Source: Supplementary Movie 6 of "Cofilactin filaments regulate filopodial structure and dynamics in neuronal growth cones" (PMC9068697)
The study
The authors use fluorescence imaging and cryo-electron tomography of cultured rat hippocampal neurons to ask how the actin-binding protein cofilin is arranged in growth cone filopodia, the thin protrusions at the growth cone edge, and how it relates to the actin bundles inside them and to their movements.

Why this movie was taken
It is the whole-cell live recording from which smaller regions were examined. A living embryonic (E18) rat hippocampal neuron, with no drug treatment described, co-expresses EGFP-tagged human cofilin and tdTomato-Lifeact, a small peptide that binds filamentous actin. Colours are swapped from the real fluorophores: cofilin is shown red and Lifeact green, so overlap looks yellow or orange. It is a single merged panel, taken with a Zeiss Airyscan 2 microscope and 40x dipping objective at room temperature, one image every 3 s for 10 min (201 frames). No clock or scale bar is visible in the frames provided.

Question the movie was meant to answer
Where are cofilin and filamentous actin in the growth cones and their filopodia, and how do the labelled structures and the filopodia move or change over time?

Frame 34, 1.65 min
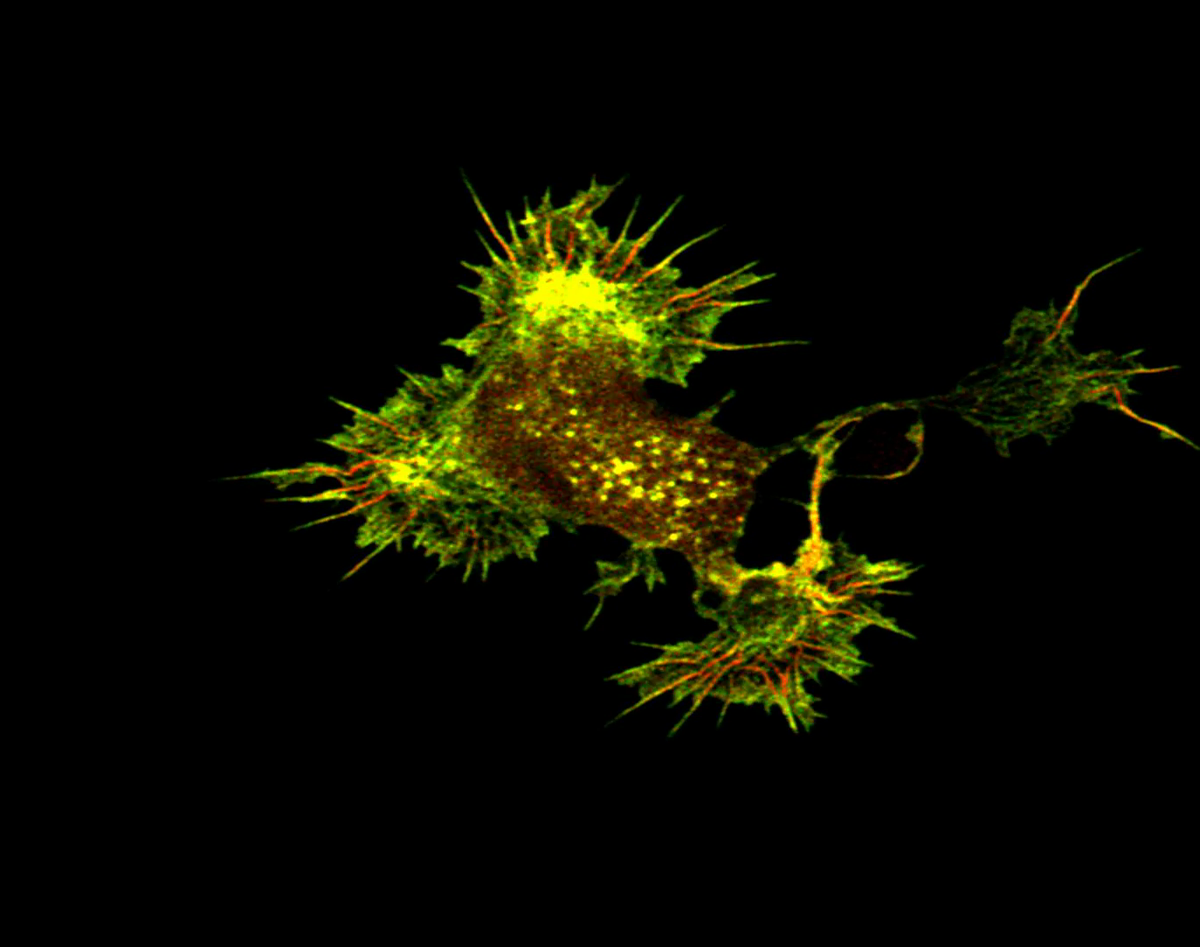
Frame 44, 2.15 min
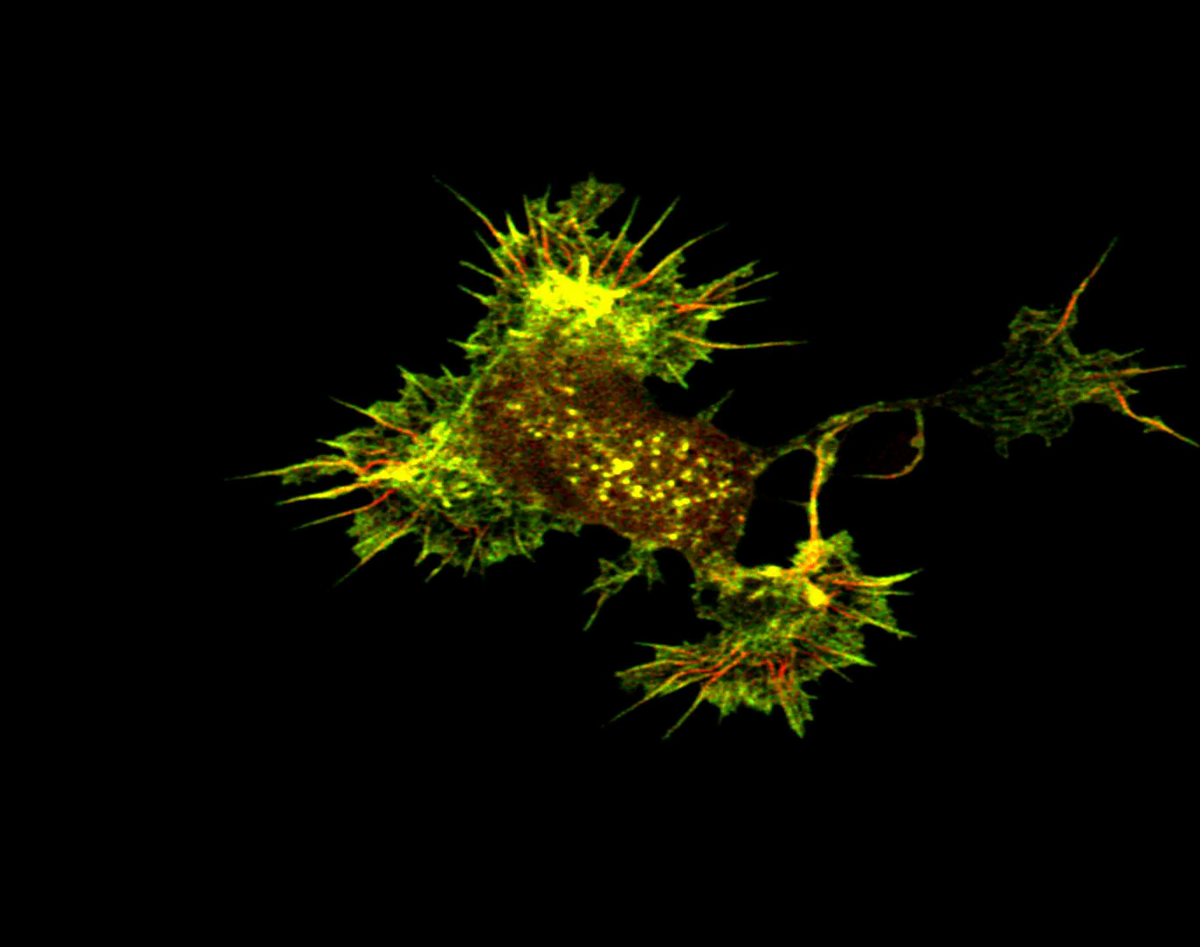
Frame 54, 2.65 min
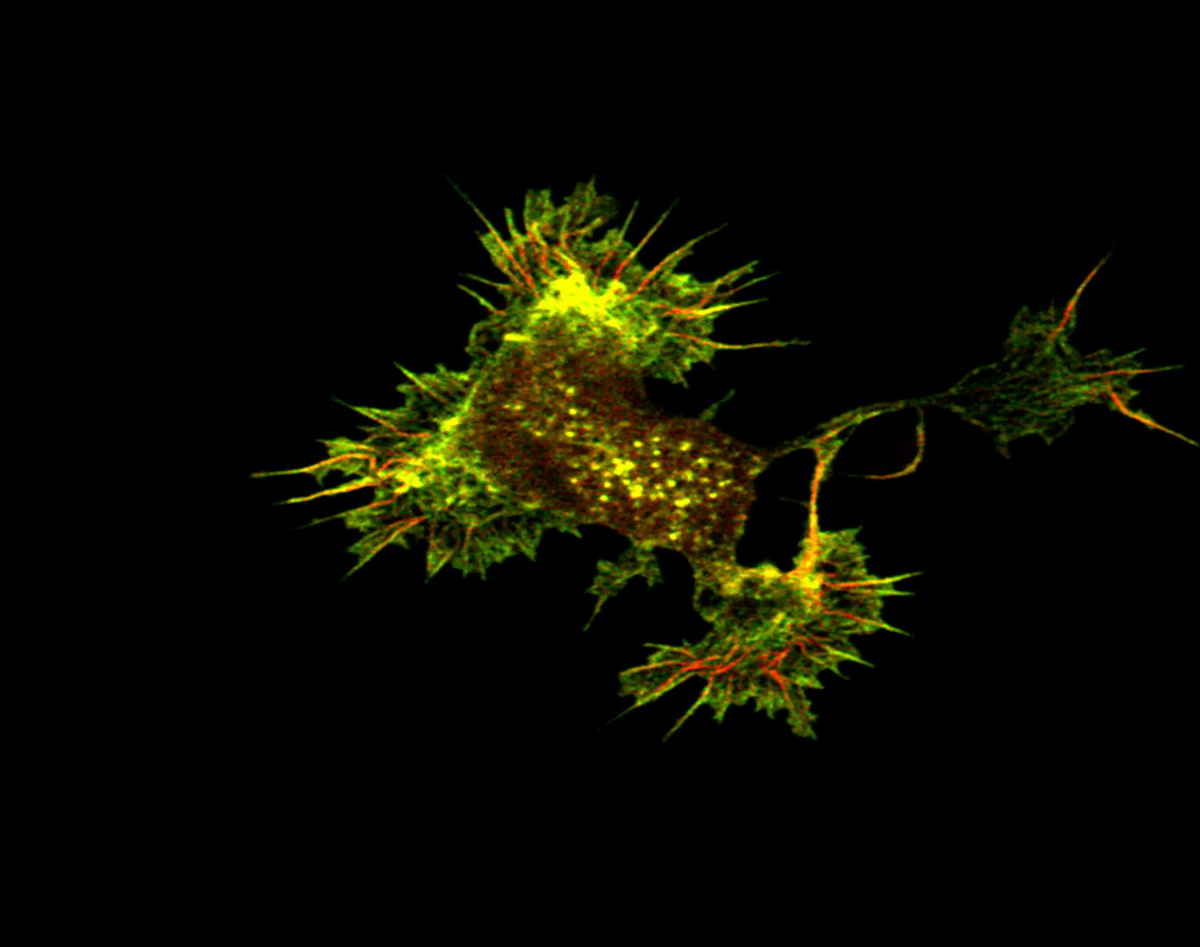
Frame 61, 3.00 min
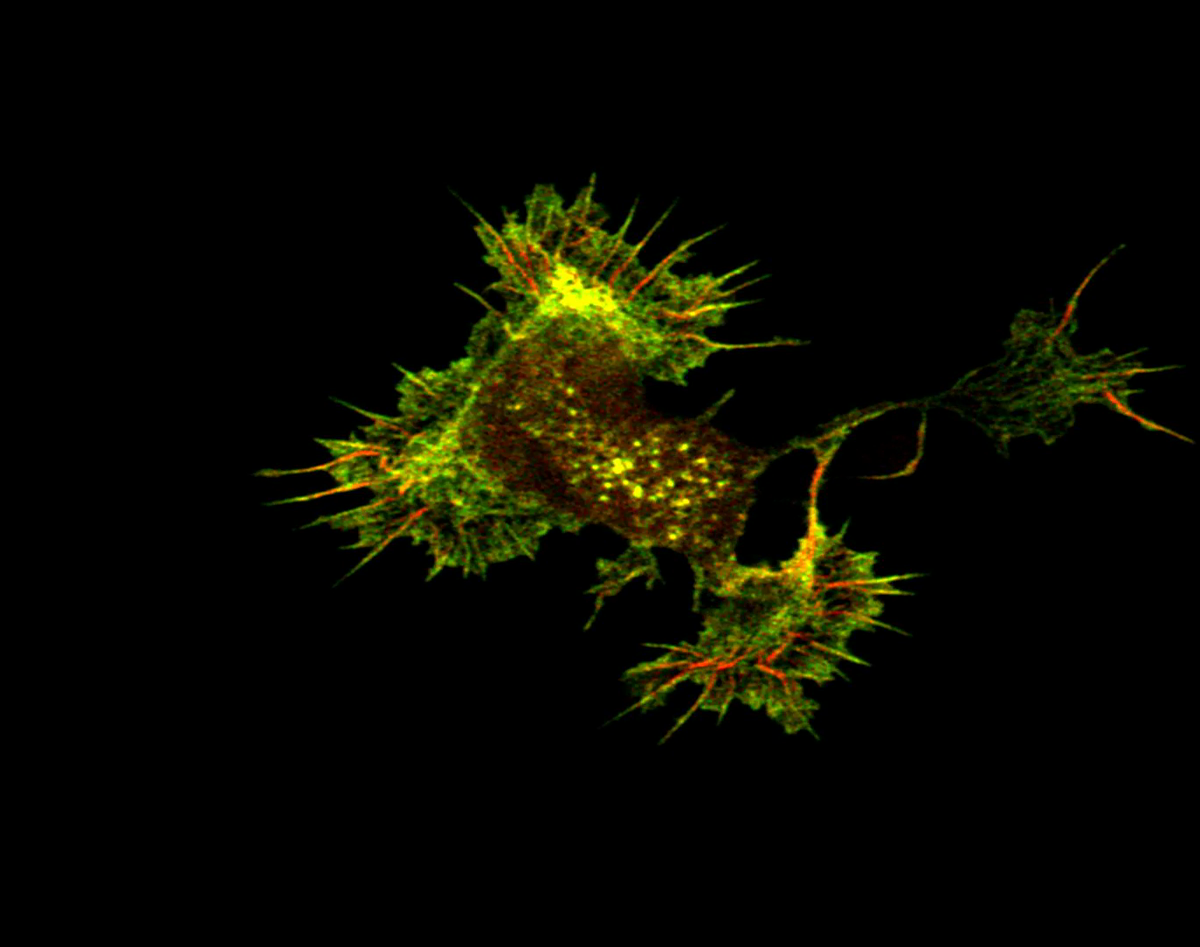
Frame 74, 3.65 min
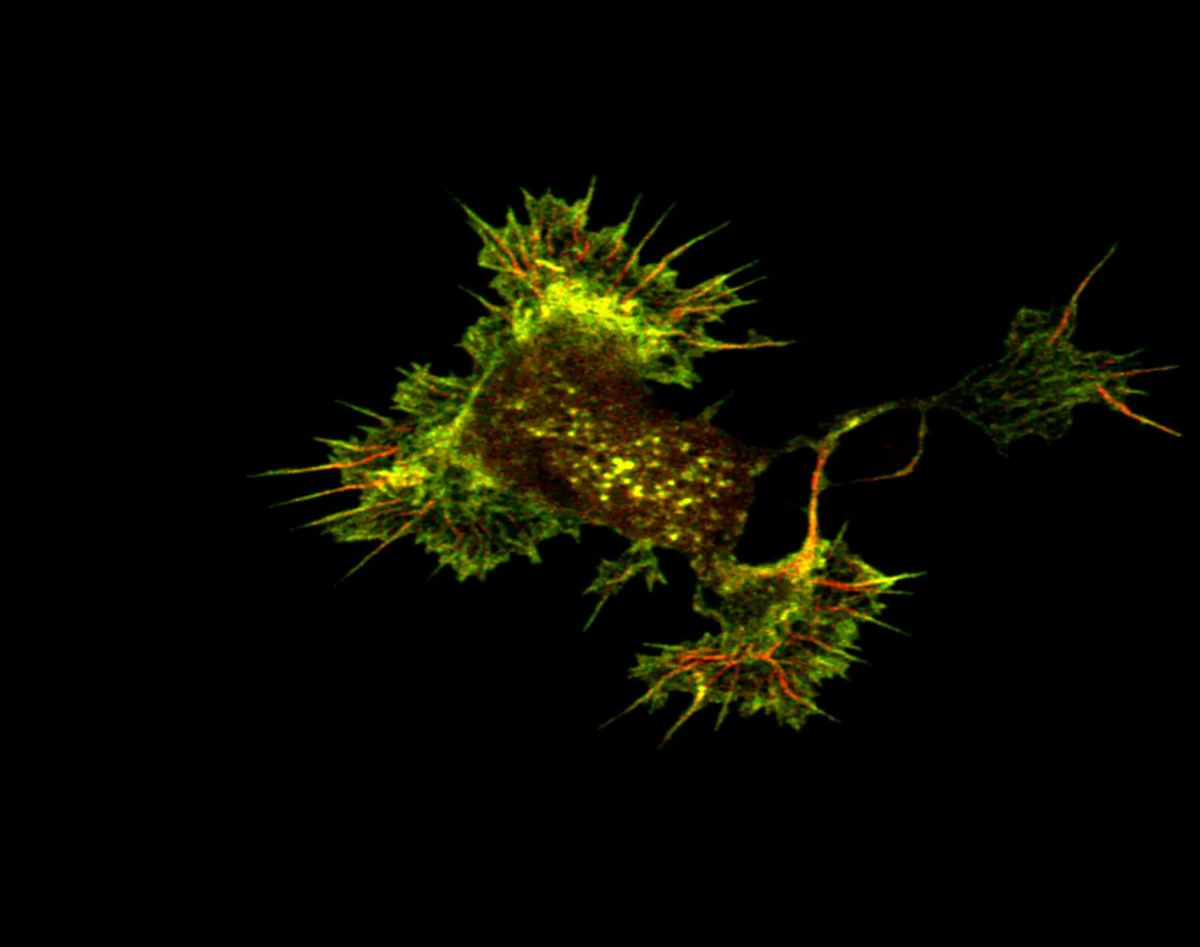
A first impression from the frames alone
A bundle breaks at a tight fold inside its cofilin-rich stretch; the outer piece survives and the rooted piece is lost. Seen: the shaft bends near its root from about 1.65 min, folds to a steep elbow by 2.65 and separates at about 2.7 min. Both reporters fall in the gap. The outer shaft then straightens and keeps its reach with cofilin still present, while the stranded limb fades by about 3.5 min. Known: partly decorated filaments sever preferentially at decoration boundaries, and strain favours this. Inference: curvature and decoration together could set the break point, and the two pieces of one decorated bundle then have opposite fates. A filopodium that loses its root and survives is unexpected if rearward pull on the root controls its length.

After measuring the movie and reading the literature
Folded filopodium loses its root, outer part survives
In one filopodium of one nerve cell, the cofilin-rich base folds into a Z, the bundle appears to part at one corner, the inner piece disappears and the outer part straightens and persists; the authors already published this same filopodium as their example of kinking and breakage.

No test here can show why the bundle parted: there is one plane, no perturbation and one clear event in one cell. What can be said is what was seen.

A filopodium is a thin rod of bundled actin whose root is carried inward and taken apart. The uppermost long filopodium of the left cone folds into a Z inside its cofilin-rich base; a gap opens at the outer corner, the inner piece is lost and the outer piece straightens. The corner sharpens from 150 to 94 degrees between 2.15 and 2.9 min, and cofilin there falls from the level of the adjoining arms to 0.5 at 2.85 min and 0.35 at 3.15 min. It then stays at 0.43-0.56. An unbroken neighbour stays at 0.74 or above except for one early frame at 0.56. The inner limb is gone by 3.65 min and the outer end stays clean for almost a minute more.

Several results cut against the first description or mine. Parting is nearer 3.0 than 2.7 min. Lifeact does not report it, because the adjoining arm is no brighter than the veil by then. Whole-frame brightness drops about 18% in the same interval, so focus change cannot be fully dismissed. The tip's rearward drift does stop at frame 60, within 58-63, matching the parting, but an equally large slowdown occurs near frame 130, so that timing is only suggestive. The outer shaft keeps its reach to about 4 min, then slowly withdraws.

I put real parting of the core at about 80%. That cofilin and curvature chose the site is plausible and untested: strong cofilin lies on both sides and filament-scale boundaries are unresolved.

It is not a new finding. The filopodium is Fig. 6d, and Supplementary Movie 7, 'Breakage of filopodium in the cofilactin bundle region', is a rotated crop of the same frames. Fig. 7a, a still-continuous kinked bundle in another cell, is offered as severing in progress, and the discussion invokes cofilin boundaries and myosin II; in review the authors softened 'break' to 'kink'. They do not state which corner parts or each piece's fate. Survival without a root is expected from Aplysia work on root buckling and myosin-II severing, and in vitro data suggest curvature may speed severing of cofilin-decorated segments. Independent repeats: 0 in the three movies opened, one of which is this event.

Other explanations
1) Bundle continuous, limb tilted out of focus. For: brightness falls in the same interval; the gap is only about 10 px. Against: the outer end stays clean to frame 92 as the shaft straightens, and the limb does not return. Needed test, a z-stack, does not exist. About 12%.
2) Two overlapping bundles mistaken for one. For: a neighbour lies close to the inner corner. Against: one continuous ridge runs from shaft through both corners to the root before the gap. About 5%.
3) Cofilin lost locally while bare actin still bridges. For: gap Lifeact is not below the arm after frame 60. Against: no Lifeact line crosses the gap. The veil background makes this test weak. About 8%.
4) Break at a cofilin/bare-actin boundary (first reader's idea, also the source's). Strong cofilin lies on both sides, so no boundary is resolved; filament-scale boundaries are below this resolution. Cannot tell.

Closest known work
Nearest: PMC9068697 (source, opened): same filopodium, same event, same cofilin-severing idea. Left as new: only timing, which corner parts, and the two fates in this one example.
PMC3281045 (opened, passages): Aplysia growth cones; buckling of proximal filopodium roots, root severing by myosin II (citing the group's earlier work, not opened), longer unbuckled filopodia in blebbistatin. Same kind of process; no cofilin label.
PMC10949937 (opened, passages): in vitro, cofilin fragments fascin bundles and removes fascin; curvature of cofilin-decorated segments may accelerate severing; cites the source's kinks. Purified filaments.
PMC8960877 (opened, passages): filopodial shafts twist and buckle; no break passage returned.
PMC7961102, PMC10111394, PMC9016625 (abstract openings only): severing at cofilin boundaries, bent filaments, growth-cone cryo-ET.

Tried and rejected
Movie 7 as an independent repeat: same event. Movie 8 as a second break: not clear; ridge maxima are biased upward in noisy veil. Bottom and top cones of the main movie seen only every 10 frames: bent cofilin roots, no second clean break identified, not a systematic count. Lifeact gap as evidence of actin loss after frame 60: rejected. Tip slowdown as a unique mark of the break: rejected. Failed technically: checks.

